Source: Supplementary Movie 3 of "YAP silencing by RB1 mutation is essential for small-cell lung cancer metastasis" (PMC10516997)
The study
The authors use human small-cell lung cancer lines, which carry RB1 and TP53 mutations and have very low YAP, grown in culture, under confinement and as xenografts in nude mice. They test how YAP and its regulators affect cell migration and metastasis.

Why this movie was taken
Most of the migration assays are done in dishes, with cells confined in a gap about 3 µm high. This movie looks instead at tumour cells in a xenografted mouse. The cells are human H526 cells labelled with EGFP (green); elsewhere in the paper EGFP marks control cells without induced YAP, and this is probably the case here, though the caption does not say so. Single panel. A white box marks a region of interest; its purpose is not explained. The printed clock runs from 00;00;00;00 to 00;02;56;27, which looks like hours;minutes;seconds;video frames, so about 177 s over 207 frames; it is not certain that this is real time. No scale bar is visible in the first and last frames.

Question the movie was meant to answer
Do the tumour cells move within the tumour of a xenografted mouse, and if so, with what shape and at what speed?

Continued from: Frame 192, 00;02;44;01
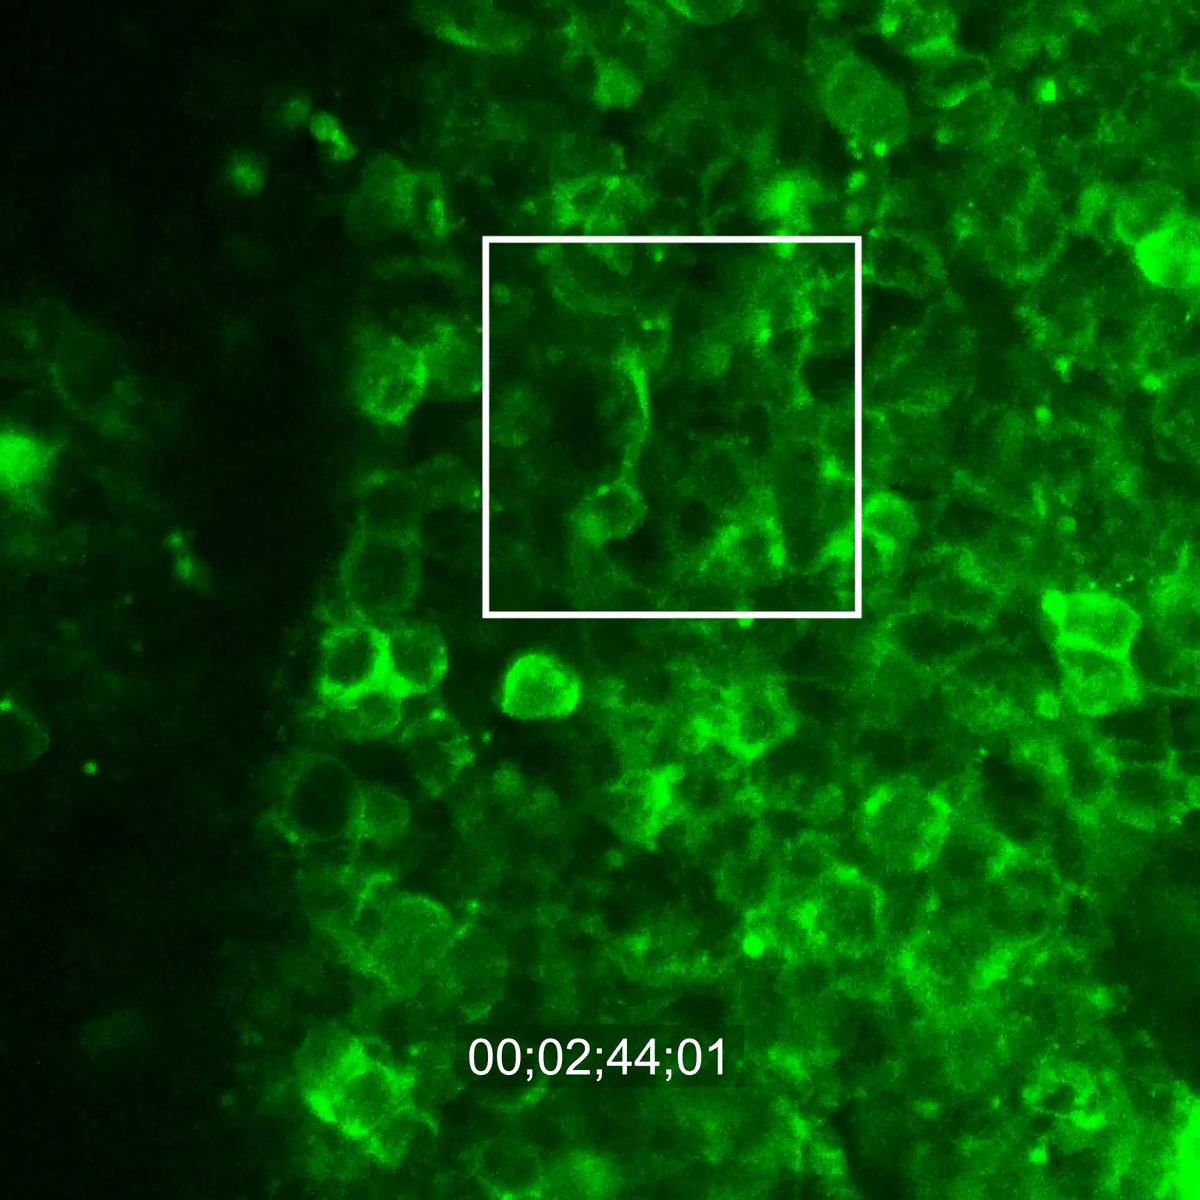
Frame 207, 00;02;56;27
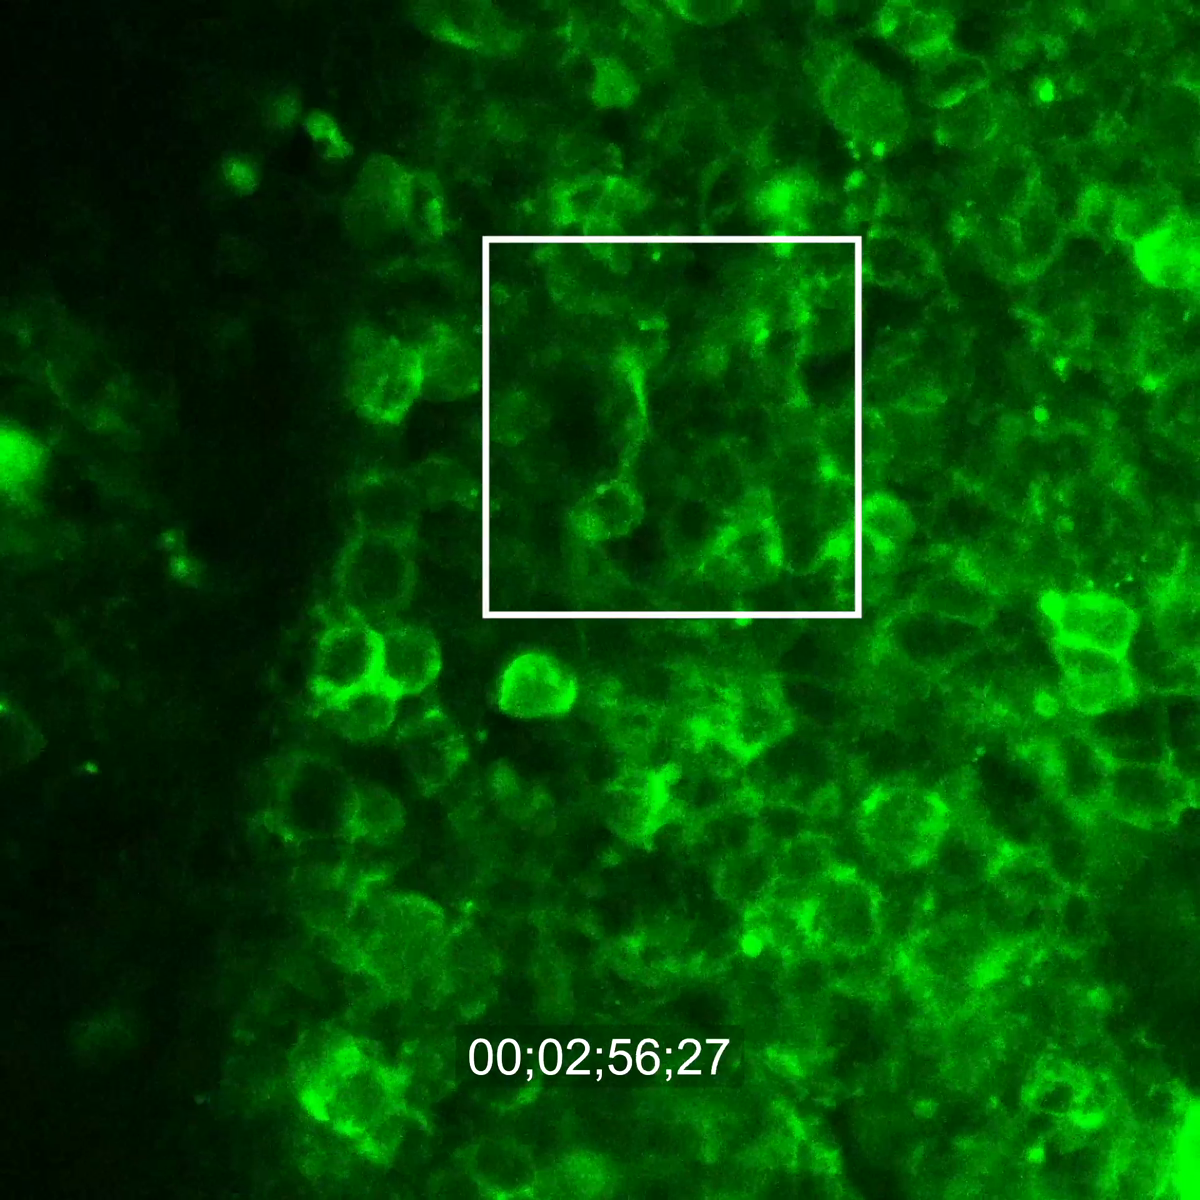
The strand in the boxed region stays stalled to the end. Its foot shifts by less than a tenth of a round-cell diameter, about as much as the surrounding tissue, while the upper end stays put. The loop now looks like a more complete ring around its dark centre, as a cell body would, with the thin column still joined to it. That slightly favours a rounded H526 cell with a trailing process, a foot wrapped around a neighbour, or a separate cell touching the strand, over a simple growing tip.

Over three minutes, the best evidence for motility is therefore one elongated, deformable strand. Its lower end advanced about 1.2 round-cell diameters between 17 and 51 s, roughly 20 µm/min if the clock and assumed cell size hold, then curled on at about 8 µm/min until about 110 s and paused. The first part overlaps a change of depth, so that rate is an upper estimate. The rear never followed, so whole-cell migration is not established. Tissue drift has nearly stopped, remaining slightly larger at the margin than in the deep tumour. The bright round cell stays compact and bleb-free, but slow crawling by it or its neighbours would be missed on this timescale.

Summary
H526 small-cell lung cancer cells pack this xenograft among unlabelled host tissue and line a dark space that could be a vessel, a cleft or stroma. Their weak adhesion and crowding could favour amoeboid movement, in which actomyosin contraction drives blebs or a stable front, but the movie does not show force or adhesion. Shared motion dominates. The tumour slides away from the dark space for about 22 s, then eases back, so the oval and bright round cells end near their starting position along that axis. This out-and-back path fits slow animal movement or tissue recoil better than simple settling. Focal depth also changes, most strongly before about 35 s.

In the box, an EGFP patch appears between 12 and 22 s and lengthens into a strand by 44 s, forking around a dark rounded body. Its lower limb fills by 51 s, and its foot then curls around another dark centre while its upper end stays put. The lowest edge stops at about 108 s and the loop closes at about 115 s, ending as a ring joined to a thin column. The bright round cell stays compact without a sustained bleb.

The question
The movie answers this only partly. No cell clearly translocates through the tumour. The authors' caption calls this fast amoeboid migration, and the best candidate is the boxed strand. Assuming real time and 10 µm cells, its front advances at roughly 20 µm/min between 17 and 51 s, then its foot follows a curve at about 8 µm/min until about 110 s. Confined stable-bleb zebrafish cells migrate at about 17 µm/min, and similar cells in embryos at about 8.5 µm/min (PMC4328143), so these rates are plausible, but here they describe a front, not a whole cell. Between 35 and 51 s the boxed region changes much more than tissue elsewhere and the neighbouring punctum stays sharp, which favours real local movement. Entry into focus still probably contributes earlier, and to the late brightening of the loop. The rear never follows. In the companion xenograft movie of H209 cells, the boxed body also brightens into view as it lengthens, so it does not settle the matter. Most other cells are rounded and passively carried; slow crawling would be missed.

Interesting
First, EGFP is strongest at the rim of many cells, especially where margin cells touch (119 s, 177 s). Free EGFP should enter nuclei (PMC9437005), so this could mean membrane-associated reporter, or nuclei filling cells around poorly retained label. I am sure of the pattern, unsure of the cause. Nuclear and membrane dyes would separate these.

Second, two bright cells deep in the tumour sit stacked with a flat shared border, clear by 177 s. They could be recent daughters or simply tightly adherent neighbours. Confidence is low, because no division is seen. Longer imaging with a chromatin label and midbody staining would test this.

Third, the dark space widens unevenly between 44 s and 119 s, by about 0.7-0.9 of a cell diameter beside the ring-shaped margin cells and about 0.3 farther along, then nearly stops, while deep tissue moves less. This suggests a compliant boundary, perhaps a vessel or cleft, with moderate confidence in the widening but low confidence in its identity. Fluorescent dextran, collagen second-harmonic imaging and volumetric stacks, with respiration recorded, would identify it and separate deformation from depth change.

